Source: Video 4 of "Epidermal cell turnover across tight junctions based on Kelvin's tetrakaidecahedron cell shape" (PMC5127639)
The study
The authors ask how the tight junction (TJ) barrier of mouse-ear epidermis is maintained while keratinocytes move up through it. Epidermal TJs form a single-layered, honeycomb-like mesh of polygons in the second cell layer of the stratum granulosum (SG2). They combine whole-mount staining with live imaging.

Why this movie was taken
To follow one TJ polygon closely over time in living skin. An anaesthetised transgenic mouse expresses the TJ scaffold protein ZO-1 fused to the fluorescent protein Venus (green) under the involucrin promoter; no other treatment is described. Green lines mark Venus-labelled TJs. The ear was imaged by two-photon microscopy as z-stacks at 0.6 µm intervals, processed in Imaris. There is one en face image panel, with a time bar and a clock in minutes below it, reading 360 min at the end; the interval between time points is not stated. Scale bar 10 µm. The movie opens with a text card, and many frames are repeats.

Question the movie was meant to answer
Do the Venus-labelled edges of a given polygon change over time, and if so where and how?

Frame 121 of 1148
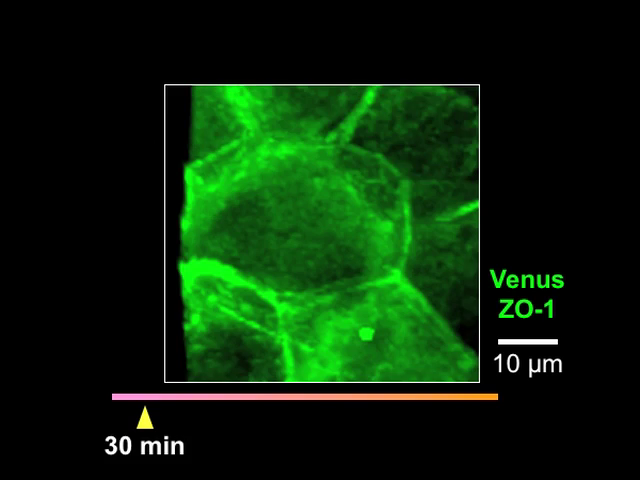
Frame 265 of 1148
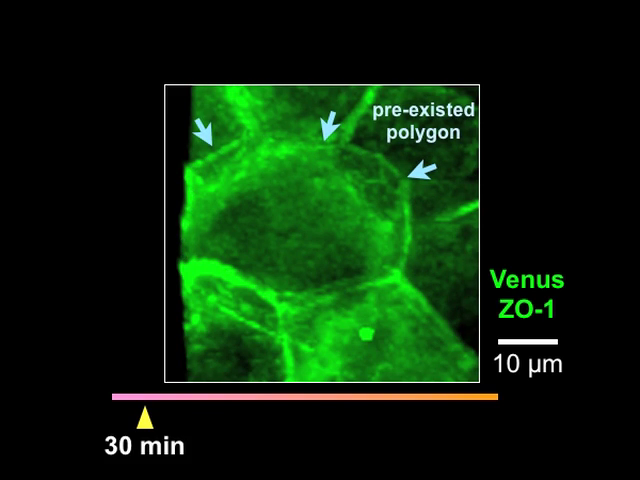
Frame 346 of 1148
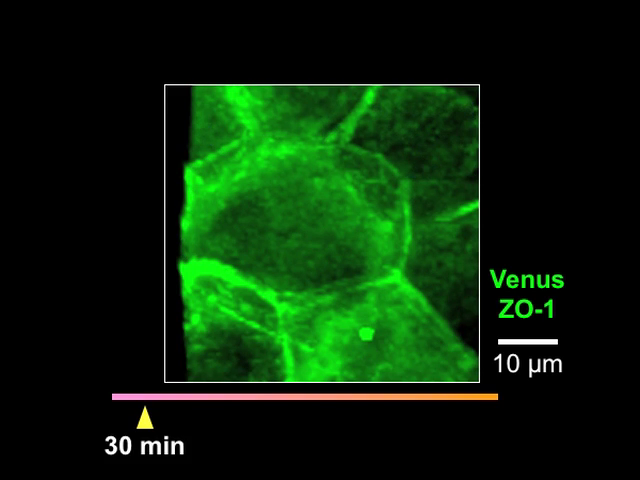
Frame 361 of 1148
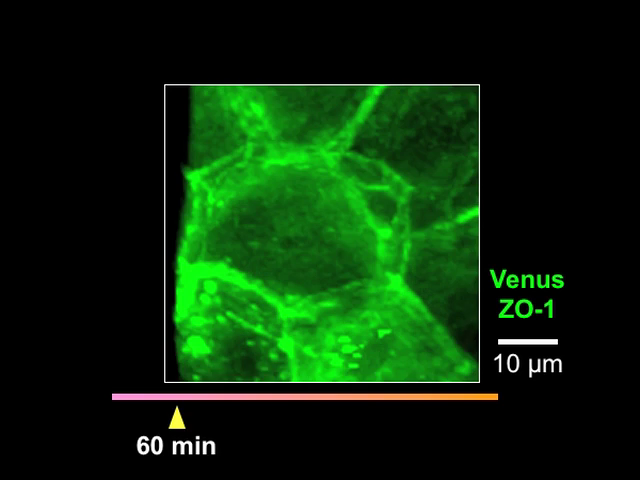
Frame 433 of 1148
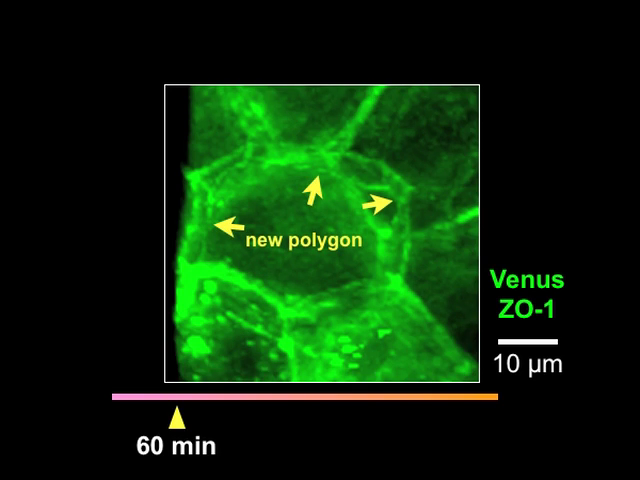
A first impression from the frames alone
The final lower left edge may be an early outer line reappearing, which would mean the neighbour was already double-edged at 0 min. Frames show: at 0 to 60 min a thin ZO-1 line runs about 5 µm outside the thick lower left edge, and faint traces of it may persist at 90 min. Haze then covers the area until 300 min, and by 330 min a thin line outside the former thick edge is the main junction. Measured roughly from the left vertex, the left part of the final line falls near the course of the early outer line; the right part matches less well. Inference: the early line could be the lower left neighbour's own new interior polygon, nested inside that neighbour's old outline. The thick shared edge would then be its old edge, lost only after about 5 h of overlap. This would explain why this side shifts outward while others shift inward, and it would make overlap times differ greatly between edges. The notes treat the early pair and the late shift as separate events.

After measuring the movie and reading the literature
Early faint line is not the final edge
Beside one skin cell in one movie, a faint junction-like line seen in the first 90 minutes fades away, and the new cell border that becomes clear at 330 minutes lies about 3 µm nearer the old border, so the first line probably did not simply come back.

First, what could not be tested: the movie is a projection, so the depth of neither line is known, and this is one edge of one polygon in one movie.

Epidermal cells leave the tight junction barrier when a smaller junction polygon forms beneath an old one and the old one is lost. The first reader proposed that, on the lower left of the followed polygon, a thin line seen at 0-60 min was already the neighbour's new edge, hidden by haze and revealed at 330 min, giving about five hours of overlap.

Both lines exist, but not in the same place. After registering the 13 time points, the early line lies 5.2-6.2 µm from the thick edge's axis and the final line 2.8-3.0 µm in the middle and right segments. Traced, they stay 3.1-3.9 µm apart, including on the left. Registration error reaches 1.8 µm; within-frame distances, though noisier at the end, also differ.

The lines are also separate in time. The early line's contrast falls from 74 at 30 min to 12 at 120. The final line scores at background on its exact course to 270 min, is fragmentary at 300 and strong at 330. Added synthetic lines of about half the real brightness or more would mostly have been found. A track search for a line moving from the early to the final position gave nothing special: 12 of 40 control tracks scored as high. Against a clean gap, weak peaks linger near the early course, and weak maxima lie near the final course at 180-240 min. The final line may therefore have started dimly under haze.

What was the early line? A collinear streak continues across the wall into the lower right neighbour. It beat all 400 random placements at 0 and 30 min, and 95-97% at 60-90 min. A polygon nested inside the lower left neighbour should not do this; an outline at another level could. Faint Venus lines above the junction, and reports of junction networks in SG1 and remnants in cornified layers, make that plausible, not shown.

The late outward shift is best read as the neighbour's own turnover: haze drops as the new edge brightens at 300-330 min. The paper's model predicts neighbours following one by one, with the polygon growing outward. Figure 1F ends at 300 min and its schematic omits the early line and the final shift.

So two lines are real, their identity is not supported, and what remains is a probable single example of the published model.

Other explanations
1. Same junction hidden by haze and moved 3 µm inward (about 12%). For: weak residual peaks at 120-240 min and registration error up to 1.8 µm. Against: migration track no better than controls (12 of 40 reach it), within-frame distances differ, the line fades in place to 120 min.

2. Projection tilt gives one junction two positions (under 5%). Group heights of exterior and interior polygons differ by about 1 µm, though single vertices in one field span about 5.6 µm, so tilt is possible; it would need to be extreme at this edge alone.

3. The final line existed dimly from about 180 min or earlier under haze (about 35%). Weak maxima near its course at 180-240 min support this. At 0-30 min its course is a dark trough (flank contrast -20, -32) and a line of 40-60 units would have been found. This does not make it the early line.

4. The early line is a fold or filament, not a junction (about 25%). Not separable without z or a second marker.

5. An aborted interior polygon of the neighbour, later replaced by another (about 8%). Disfavoured by the streak crossing the wall.

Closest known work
Nearest, opened: PMC5127639 (the source). Same movie; predicts sequential neighbour turnover and outward edge replacement. Left as new: one live example of that step at 300-330 min and the undescribed early line, in 1 edge.
PMC5919969 (passages): single SG1 cells above the ZO-1 signal in mouse ear cornify within 10 min after about 40 min of raised calcium; compatible with abrupt haze loss; no edge tracking.
PMC3273471 (passages): occludin/ZO-1 networks over SG1-SG2 in human, similar in mouse ear; supports junction lines at more than one level; fixed tissue.
PMC9267462 (passages): junction remnants in the lowest cornified layers in human skin; electron microscopy, not live.
Abstract only: PMC7099034 (live cornification) and PMC3747223 (ZO-1-GFP, photobleaching); neither abstract reports edge replacement.

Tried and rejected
Drift: registration and within-frame distances. Migration under haze: track test no better than controls. Tilt: only argued from size. Hidden line: ridge score against shifted copies with added synthetic lines as positive control. Weak peaks 2-3 µm from the thick edge at 60-240 min and maxima near the final course at 180-240 min are not strong enough to call a line, but are not excluded. The 'top interior' control of a check was misplaced and is not used. Frame 1063 still shows the 300 min image; 330 min begins at frame 1065.

